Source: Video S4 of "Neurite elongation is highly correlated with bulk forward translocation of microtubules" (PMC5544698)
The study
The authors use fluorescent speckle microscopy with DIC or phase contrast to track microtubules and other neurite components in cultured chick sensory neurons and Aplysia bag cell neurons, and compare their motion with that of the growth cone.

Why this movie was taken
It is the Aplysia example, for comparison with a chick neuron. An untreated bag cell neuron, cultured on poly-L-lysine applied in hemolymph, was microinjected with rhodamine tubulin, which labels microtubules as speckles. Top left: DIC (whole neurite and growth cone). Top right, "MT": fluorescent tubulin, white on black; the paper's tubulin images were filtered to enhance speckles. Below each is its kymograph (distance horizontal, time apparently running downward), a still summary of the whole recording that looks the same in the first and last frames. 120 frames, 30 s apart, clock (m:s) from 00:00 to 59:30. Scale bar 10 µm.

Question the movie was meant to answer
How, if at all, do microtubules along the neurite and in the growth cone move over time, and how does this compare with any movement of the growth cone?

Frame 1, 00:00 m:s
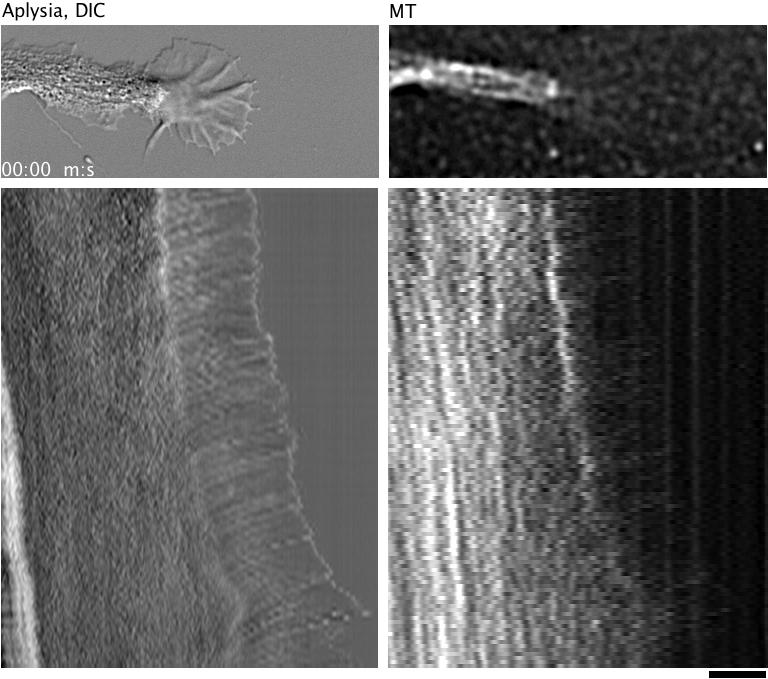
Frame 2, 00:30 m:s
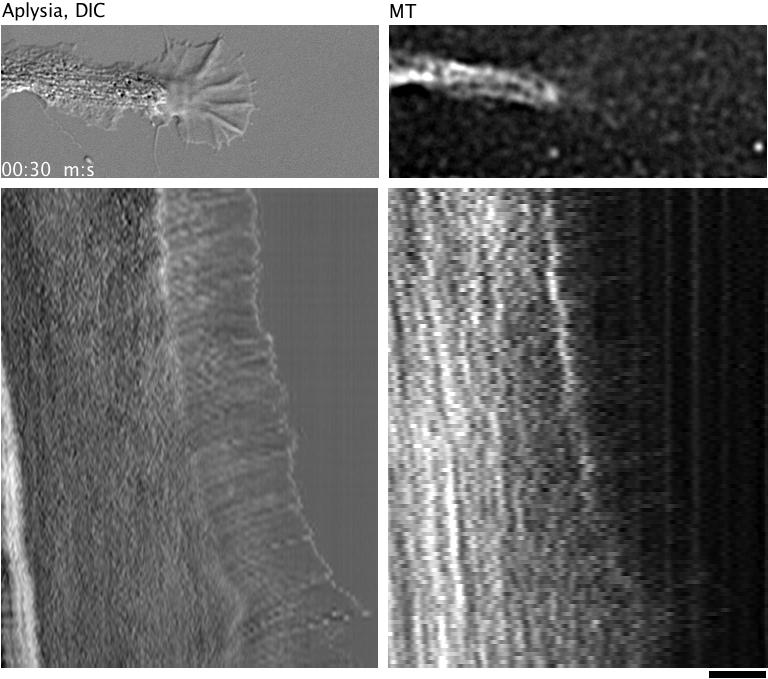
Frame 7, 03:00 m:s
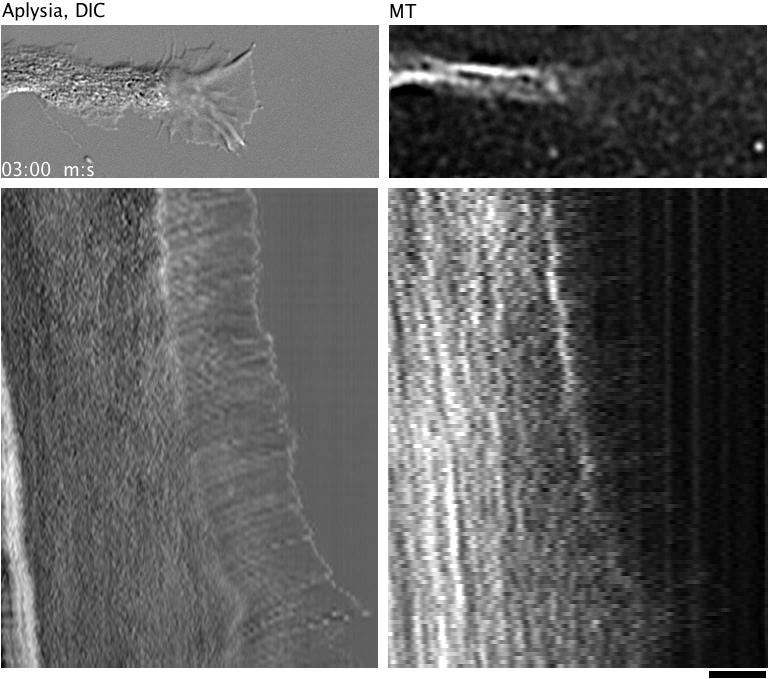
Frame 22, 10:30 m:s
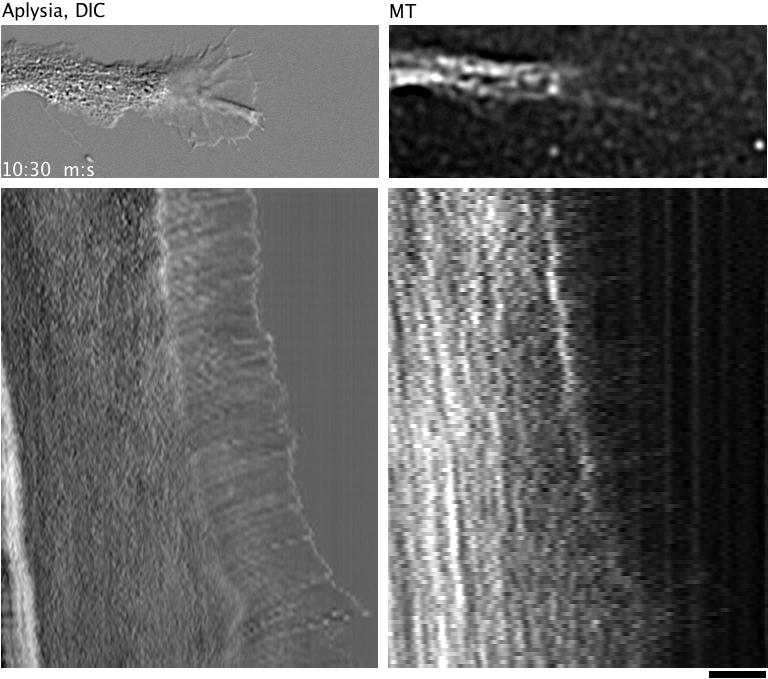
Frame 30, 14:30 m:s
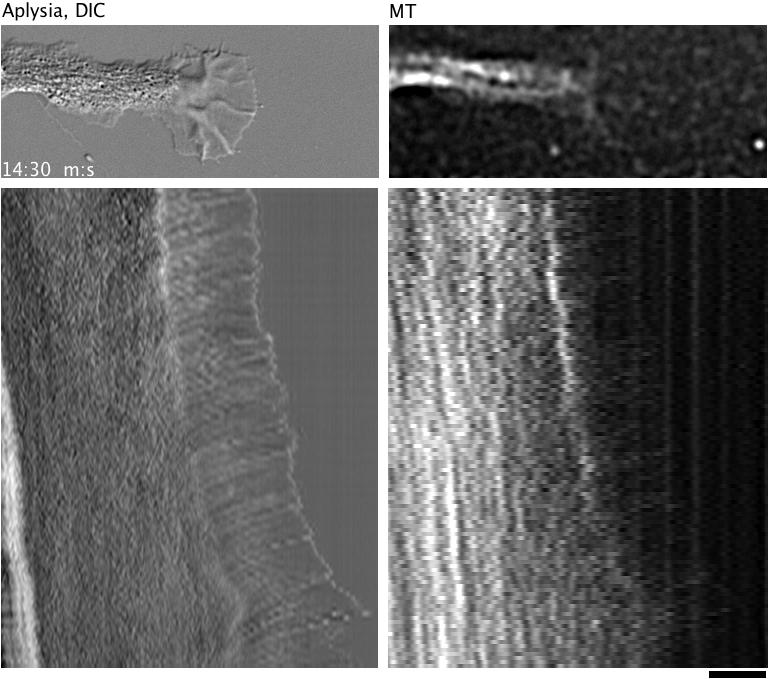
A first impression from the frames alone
A blunt, partly transverse tubulin cap coincides with a DIC border at the neck; both weaken before the bundle frays and tapers. Early on the bundle ends bluntly in a bright knot, which in several frames (about 00:00, 06:30, 08:30) looks like a short bar across the bundle. Its kymograph track lies at nearly the same distance as a sharp bright line in the DIC kymograph at the granular/peripheral border. The DIC line fades around the middle of the recording. The tubulin track weakens over a similar period, returns in part, and is lost near 38-40 min. Later the bundle is tapered and splayed, and the front makes its fastest run. Inference: a transverse structure, for example transition-zone actin arcs known from other Aplysia work, may compress or cap microtubules at the neck, and its loss may let the array fray forward. The notes treat the bright tip only as a position marker. The confound is that the bundle bends off the kymograph line near 26-28 min.

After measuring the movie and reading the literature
Blunt microtubule end softens as growth resumes
In one sea-slug neuron the microtubule bundle ends abruptly at the edge of the organelle-rich core while the tip is nearly paused, then becomes faint and drawn out by the time of the fastest advance; the image filter alone can draw a bright crossbar on a blunt bundle, so the bar is not evidence of a separate cap.

This is one cell and one episode. Early on, the growth cone is nearly paused: its front moves 1.5 µm/h over 15 min. The microtubule bundle stops abruptly where the granular central domain meets the smooth fan. With every frame straightened along the bundle, a bright tubulin band lies within about 0.4 µm of the DIC border for the first half hour. It stands 30-50 grey levels above the shaft behind it, against at most 8 elsewhere on the shaft. It halves at 25-30 min, leaves a remnant to 45 min and is then gone. The bright DIC line fades earlier and raggedly, and the two covary over minutes (detrended rho 0.35, above every circular shift), though not detectably in the first 20 min alone. So the observation holds, with corrections: the organelle border itself persists to 45 min, the bar is clear only in averages, and end width does not change steadily.

Is the bar a separate structure? It need not be. The paper filtered tubulin with a Laplacian or Mexican hat. The filter, fitted from a fixed speck in this movie and applied to a plain solid blunt ribbon, draws two rails and an end bar with bar-to-rail ratios of 1.13-1.39; the movie shows 1.07 and 1.36 early. The model is imperfect. The measured cap excess is smaller than simulated, and a solid tapered ribbon keeps a bright tip, so the later loss of the bar needs lower density or splaying as well as taper, which I did not simulate. The DIC line may simply be the slope from thick domain to thin fan; thickness is inferred from shaft granularity falling 40%.

What makes the end blunt is untested. Contractile actin arcs could do it, and one measurement favours release: the border advances at 4-7 µm/h while the cap is strong and 16-17 µm/h once it is weak. Another disagrees: the front moved 18 µm/h with the cap mostly intact and 5 µm/h just after it weakened. Nothing here labels actin or myosin. Three chick movies show no such end by eye, but their bundles are thin, and there is no second Aplysia movie.

The source prints the blunt and tapered ends in Fig. 3A and the lines in Fig. 3C without comment on shape. A review building on this work already proposes that pausing widens the central domain and rapid growth narrows it. What is left is a single-cell time course that fits that idea, and a caution about reading structure from filtered tubulin. Unfiltered tubulin with labelled actin would settle it.

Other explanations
1) Actin arcs / myosin II compress or cap the bundle and their loss releases it (first reader): about 0.18 as a cause of the blunt end. For: cap sits on the border; short-term co-variation; the border itself advances slowly while the cap is strong (7 and 4 µm/h) and faster once it is weak (17 and 16 µm/h), which fits release. Against: no actin or myosin label; the granularity border outlasts most of the cap; the front already moved 18 µm/h at 15-30 min with the cap mostly intact, and only 5 µm/h at 30-42 min after it weakened. This can coexist with the best explanation.
2) Microtubules run across or loop back at the tip: about 0.08. For: bar in averages, closed-end look in frames 41-50. Against: the filter makes a bar from a solid end. Not excluded without unfiltered images.
3) Bending off the kymograph line: about 0.03. Against: the loss remains in the bundle-following kymograph; angle uncorrelated.
4) Bleaching, focus or contrast drift: about 0.06. For: faint speck -35%, DIC background sd -30%. Against: the bundle mean and debris contrast stay nearly steady, while the cap goes to zero.

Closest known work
Nearest opened: PMC6275320, a review that builds on this source paper. Same: transverse actin arcs surround the central domain and control its shape and microtubule distribution; it proposes that pausing widens the central domain and rapid elongation stretches and narrows it. Left as new: only one cell's time course of the bundle end losing its blunt shape, with no proof of cause.
PMC4870373 (passages): large Aplysia bag cell growth cones pause, small ones advance faster. Differs: no microtubule end shape in the passages read.
PMC3281045 (passages): bag cell transition zone with myosin II; contraction compresses the central domain under jasplakinolide. Differs: drug, cells on poly-L-lysine.
PMC2595147, PMC2173029 (arc and microtubule papers): tried, not in the open collection; Burnette 2008 on bundling in the growth cone neck seen only in a reference list. These may already contain the observation.
PMC5544698: the source, opened.

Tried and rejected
Automatic tip by connected component jumped by several µm as it followed peripheral microtubules; replaced by border-anchored straightening. Bending, saturation (at most 0.7% of pixels in the boxes), fixed-speck drift judged unlikely causes. Raw rho of 0.65 is mostly shared trend, so the detrended circular-shift test is used. Simulated solid taper failed to remove the tip bar, so 'taper alone' is rejected. Chick movies were compared by eye, not measured.

